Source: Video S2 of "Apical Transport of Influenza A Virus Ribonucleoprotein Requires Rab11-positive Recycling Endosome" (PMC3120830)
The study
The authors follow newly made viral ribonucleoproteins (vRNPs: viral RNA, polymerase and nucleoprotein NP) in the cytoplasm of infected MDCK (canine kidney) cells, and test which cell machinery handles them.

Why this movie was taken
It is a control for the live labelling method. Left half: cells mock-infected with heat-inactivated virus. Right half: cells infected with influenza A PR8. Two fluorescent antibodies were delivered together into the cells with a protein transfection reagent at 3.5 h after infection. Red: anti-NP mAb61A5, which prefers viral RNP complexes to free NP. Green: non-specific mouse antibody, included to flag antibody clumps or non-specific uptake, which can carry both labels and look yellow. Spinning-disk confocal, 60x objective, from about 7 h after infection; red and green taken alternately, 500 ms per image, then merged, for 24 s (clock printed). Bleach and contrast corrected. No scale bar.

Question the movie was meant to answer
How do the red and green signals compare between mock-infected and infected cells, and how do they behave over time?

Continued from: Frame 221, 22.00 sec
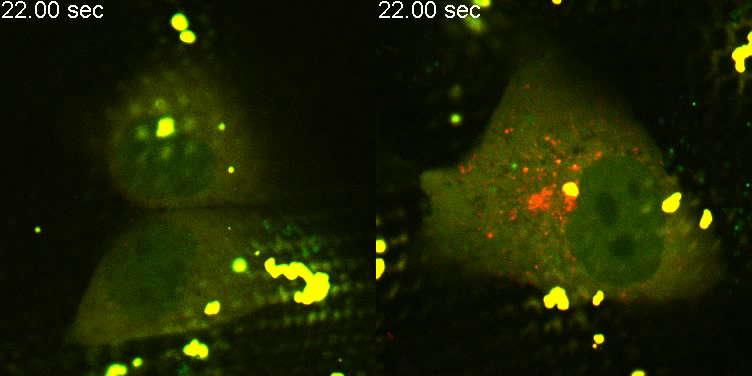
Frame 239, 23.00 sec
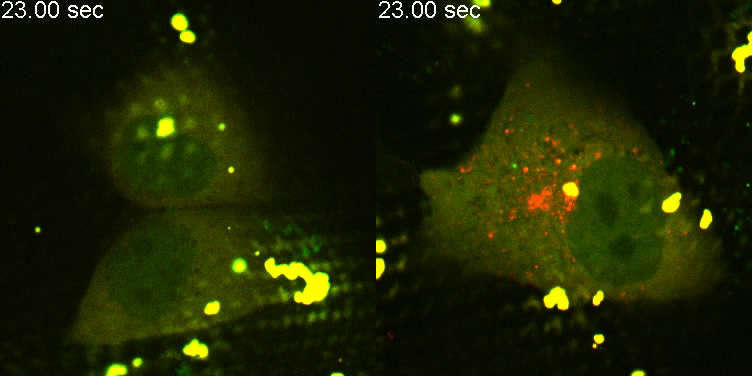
The infected cell still holds most of its vRNPs in place as the recording nears its end. The anti-NP punctum on the far side of the juxtanuclear cluster and those near the upper nuclear edge stay within about 0.2 µm. Toward the upper cell margin, two close anti-NP spots now look more like one compact spot. vRNP-bearing vesicles may be in contact there, but overlap or a small focal change would look the same, so fusion remains unshown. A faint spot beyond the top of the nucleus becomes clearer, probably by entering the optical section. The control-antibody punctum rests.

Over 23 seconds, the cluster has kept its core while its fringe rearranged. The anti-NP-rich population has remained specific to infection, supporting the label as a vRNP marker. The motion seen is mostly confinement with occasional short shifts, compatible with intermittent vesicle transport, but this control identifies neither the carrier nor the motor.

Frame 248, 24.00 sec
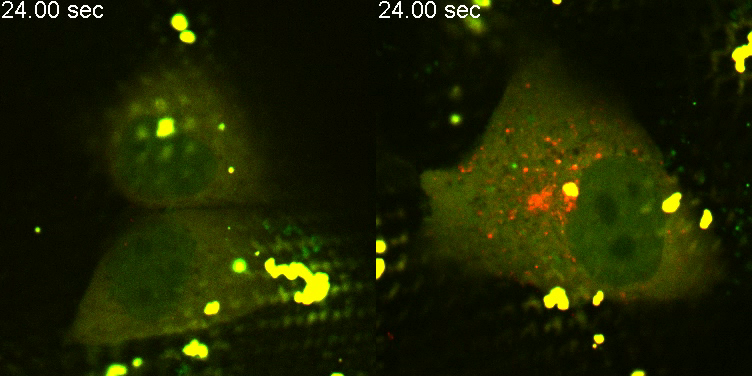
The infected cell ends the recording with most of its vRNPs still held. The main change argues against fusion: toward the upper cell margin, the anti-NP spots that looked compact at 23 seconds separate again into a short chain of two or three. My earlier suggestion of vesicle contact there is therefore weaker. Overlap, a small change in depth, or brief touching of separate vRNP-bearing structures fits better.

The row above the juxtanuclear cluster, the puncta along the upper nuclear edge and the control-antibody punctum all stay within about 0.2 µm. The cluster keeps its core while its fringe is slightly reshaped, as expected if retained material exchanges or jiggles only at its edge.

The mock-infected cells finish as they began, with antibody haze, double-labelled bodies and only isolated anti-NP specks. Delivered antibody thus marks an infection-dependent, probably vRNP-rich population. Its restrained, episodic motion suggests attachment or crowding. The longest excursion followed, about 1.3 µm inward over three seconds and then back, shows that a vRNP can move at near-motor pace here, but no sustained outward run was seen.

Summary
Influenza assembles vRNPs in the nucleus and exports them; other work shows them gathering near the microtubule-organising centre and riding Rab11 endosomes to the plasma membrane [PMC4926185]. Here, delivered anti-NP shows one infected cell holding 70–80 distinct vRNP-like puncta and a dense juxtanuclear cluster, probably at the recycling compartment. From 0 to 24 s the cluster keeps its core, with no evident net release, but the arm linking it to the nuclear edge, continuous until 4 s, is scattered spots from about 5 s on. In each second about three-quarters of puncta stay within roughly 0.2 µm, probably tethered or crowded. A few move. One vRNP near the upper margin travelled about 1.3 µm toward the cluster from 4 to 7 s, began returning at 8 s and was back near its start at 12 s. Another stepped about 1.1 µm at 14 s to join a chain of puncta, whose members approached and separated without visible fusion. No sustained outward run was seen. A control-antibody particle ran outward by 7 s, reversed and ended about 1 µm from its start, so movement alone does not identify vRNPs.

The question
The movie answers the comparison clearly for these cells. Counted the same way throughout 0–24 s, the infected cell has 68–81 puncta rich in anti-NP with little control antibody, and the two mock-infected cells together have none or one, besides fainter specks. The mock-infected cells otherwise show antibody haze and double-labelled bodies. The extra label therefore depends on infection, not delivery alone. Behaviour is answered partly: large double-labelled bodies stay fixed, and most anti-NP puncta are confined with occasional hops or reversing excursions. One-second sampling, a thin section and few cells limit tracking; the companion Video S1, sampled every 0.25 s, shows tracked vRNP paths approaching a nuclear width, so longer runs may be missed here. Contrast correction prevents intensity comparison between conditions, distances rest on an assumed nuclear width, and carrier and motor are not identified.

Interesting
1. The juxtanuclear cluster keeps its core while its nuclear-side arm breaks into spots. It could be a reservoir exchanging vRNPs with the cytoplasm, or simply jiggling membrane. Persistence is well supported; exchange is a guess. Photoactivating or bleaching tagged vRNPs in the core, with Rab11 labelled, would test it.

2. One vRNP moves inward in three successive steps at 5–7 s and returns by 12 s; another joins a chain at 14 s whose members keep approaching and separating. Opposing motors on a shared track, or elastic tethers, could explain both, and such meetings might let genome segments associate. The excursion itself is well supported, its cause is not. Elsewhere, vRNP puncta kept much of their movement after microtubule loss, although Rab11 vesicles slowed [PMC6946661], so microtubule and actin disruption should both be tried, with fast volumetric imaging of two segments. Because bivalent antibody might itself link complexes, Fab fragments should be compared.

3. Mock-infected cells contain a few faint anti-NP specks; one near the lower nucleus is present from 0 to 24 s. They could be NP from the inactivated input virus, or antibody that lost its control partner by chance. My confidence is low. Cells given antibodies but no virus would distinguish these.

